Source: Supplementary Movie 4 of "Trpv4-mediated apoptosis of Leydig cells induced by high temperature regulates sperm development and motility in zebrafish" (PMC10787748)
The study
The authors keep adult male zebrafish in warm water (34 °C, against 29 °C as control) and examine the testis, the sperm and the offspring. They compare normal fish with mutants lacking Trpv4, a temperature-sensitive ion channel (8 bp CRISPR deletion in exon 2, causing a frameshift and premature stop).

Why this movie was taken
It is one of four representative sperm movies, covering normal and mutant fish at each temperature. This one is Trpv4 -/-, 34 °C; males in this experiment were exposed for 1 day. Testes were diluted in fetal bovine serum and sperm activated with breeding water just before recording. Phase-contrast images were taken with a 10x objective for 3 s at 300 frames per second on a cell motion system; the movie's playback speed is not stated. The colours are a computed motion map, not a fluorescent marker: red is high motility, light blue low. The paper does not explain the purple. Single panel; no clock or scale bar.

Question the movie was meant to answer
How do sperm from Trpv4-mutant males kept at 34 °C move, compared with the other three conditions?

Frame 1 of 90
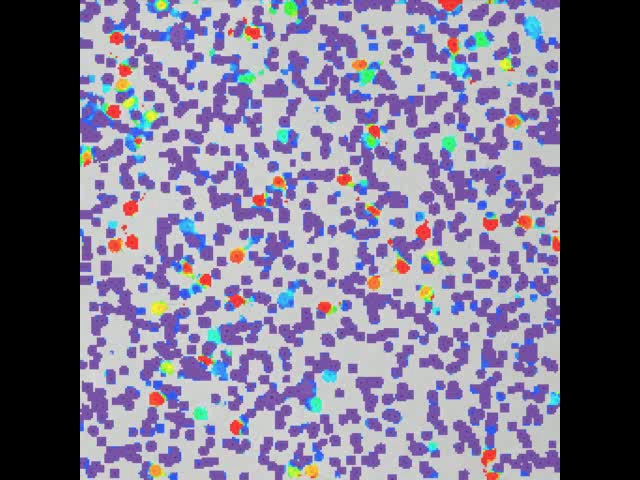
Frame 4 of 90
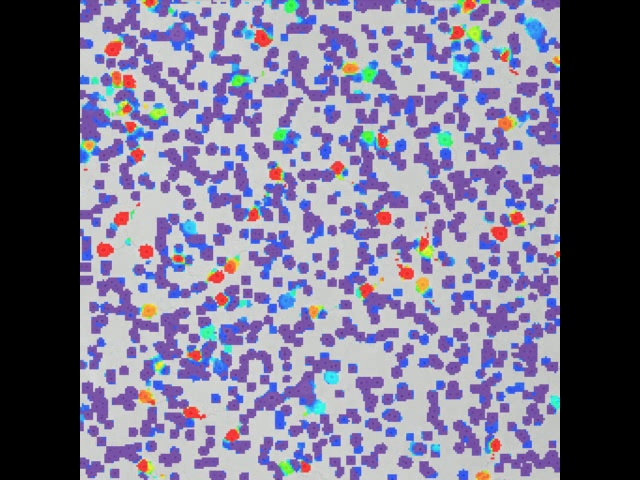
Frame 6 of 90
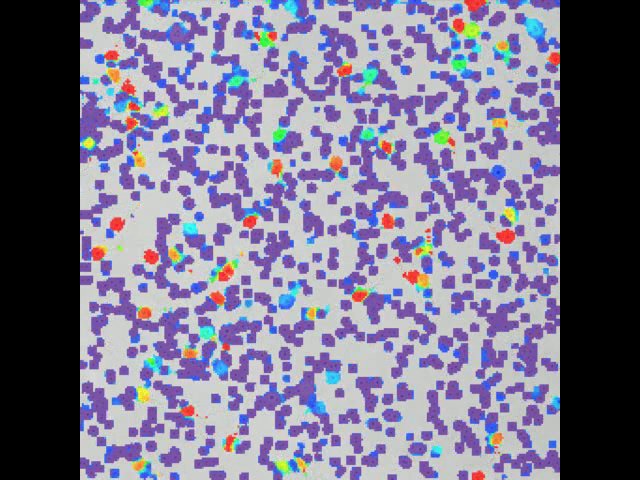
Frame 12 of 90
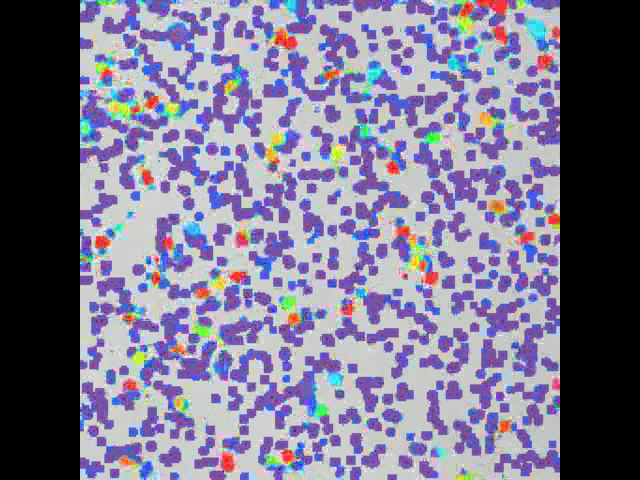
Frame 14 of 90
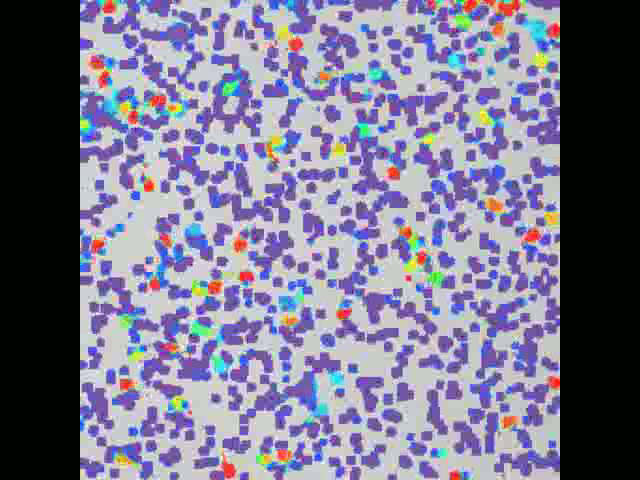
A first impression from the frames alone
Warm Trpv4-lacking sperm mostly swim straight or in gentle arcs, unlike the warm normal clip. Here most tracked swimmers hold a heading or bend gently, and only some close wide loops. My comparison with the other three clips found that normal sperm at 34 °C were the circling, slow outlier. If real, heat may need Trpv4 to bias the beat, perhaps through calcium entry. It is also possible that a day of heat acts in the testis and leaves a lasting change, because the sperm are activated outside the fish. Single fields with different density, flow and focal depth cannot establish this.

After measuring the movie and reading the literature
Warm mutant sperm swim straighter than warm normal
In one clip per condition, most sperm from normal zebrafish kept a day at 34 °C swim slowly in small circles while most sperm from fish lacking Trpv4 swim straight or in gentle arcs, a contrast the authors already report and draw.

Two limits come first. There is one field per condition, so nothing here tests variation between males. Nothing in the clips tests a cause.

The first reader was right about what the movies show. In the clip from Trpv4-lacking males kept a day at 34 °C, 57 of 82 tracked sperm swim straight or in gentle arcs. In the matching clip from normal males, 27 of 38 turn tightly. Of tracks long enough to judge, 14 of 28 normal ones complete a full circle and none of 38 mutant ones did in my tracking, although the authors' figure shows a few mutant loops that I did not follow round. The contrast is plain without a tracker and holds in equal time windows, 178 against 33 degrees.

Stage drift is absent, repeated pictures were removed, and jitter on straight synthetic tracks gives only 7-13 degrees over 16 frames. Speed is a partial confounder. At matched speed the difference remains but is weaker: 22 of 29 tight against 7 of 19, p 0.035. Mutant sperm at 29 °C are almost as slow as the circling ones, yet only 14 of 84 turn tightly, so slowness is not enough.

This is already published. The source paper says normal sperm after 34 °C follow small circular trajectories and mutant sperm do not, and Fig. 4b draws the tracks, apparently from these fields. A further normal 34 °C set shows the circles again.

Of the reader's two explanations, heat acting in the fish fits better. Isolated normal sperm warmed for 20 minutes at 34 or 40 °C kept their speed and mostly long paths, with only a few small loops. The steroid 20β-S partly restored speed and straightness. The authors blame Trpv4-dependent loss of Leydig-cell hormone. That step is inferred: the steroid was undetectable, its enzyme fell significantly only at 3 days while sperm were tested at 1, and 20 minutes is not a day. Calcium entry through Trpv4 in sperm is untested. Calcium release does make zebrafish sperm curl (PMC4749565), so it may be the last step.

What I found no trace of in the paper is a number for curvature. Mine hint that mutant sperm at 34 °C bend a little more than at 29 °C: 13 of 38 turn past 180 degrees against 4 of 55 and 2 of 21. The hint disappears at 270 degrees and changes with the window, and normal 29 °C sperm in Fig. 4e loop widely. I would not build on it.

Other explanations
1. Sperm-intrinsic Trpv4 calcium entry (first reader's lead). For: Ca2+ release makes zebrafish sperm curl and spin (PMC4749565); TRPV4 is heat-activated in human sperm (PMC6051745). Against: direct warming did not slow sperm or make circles dominate; partial hormone rescue. No calcium test exists here. As main cause 0.2; as a downstream step it is open.

2. Swimming against the glass or focal depth in Movie 2. For: surfaces make circles (established knowledge); turns lean one way, 14 against 7 long tracks. Against: circles also dominate the WT 34 °C control of Fig. 4e and Supp Fig 9. It may turn a biased beat into flat circles. As sole cause 0.1.

3. Preparation variance. For: WT 29 °C sperm in Fig. 4e show many loops, unlike Fig. 4b; circles are not exclusive to WT 34 °C. Against: small circles dominate only in the WT 34 °C panels. For the large contrast 0.15; for the slight extra curvature of mutant 34 °C, likely.

4. Slow sperm circle more. For: curvature falls with speed in WT 29 °C and KO 29 °C (rank r -0.41, -0.44), and speed matching weakens WT 34 v main to p 0.035. Against: KO 29 °C at the same speed has 14 of 84 tight against 22 of 29. As sole explanation 0.1.

5. Tracking, codec or drift artefact. Against: no shift, synthetic control, tracker-free projection and the authors' own tracks agree. <0.02.

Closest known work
PMC10787748 (opened; source paper, nearest): same finding, same clips, same contrast. Left as new: only numbers for curvature from one field each.

PMC4749565 (opened at passages): zebrafish sperm paths bend and spin after Ca2+ release; same species and motion change, no heat or Trpv4.

PMC11178939 (opened at passages): zebrafish calaxin and calcium-dependent waveform; no heat or Trpv4.

PMC11335209 (opened at passages): blocking Trpv4 in seabream sperm impairs motility at 60 s after activation; seawater, no heat.

PMC6051745 (opened at passages): TRPV4 as heat-activated channel of human sperm; acute, other species.

PMC4354980 (abstract only): non-rolling mouse sperm with asymmetric beat swim in circles.

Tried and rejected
Stage drift: none. Repeated frames: present in all four, removed. Track length: equal windows of 12-28 frames, contrast stays (p 8e-7 to 9e-6). Centroid jitter: synthetic straight tracks. Tracker dependence: projection. Early against late halves: contrast present in both. Speed confound: not fully removed, since the matched comparison with main is only p 0.035/0.015. Not possible: depth, flow, per-male replication, calcium, Trpv4 drugs, absolute speed (playback rate not stated).

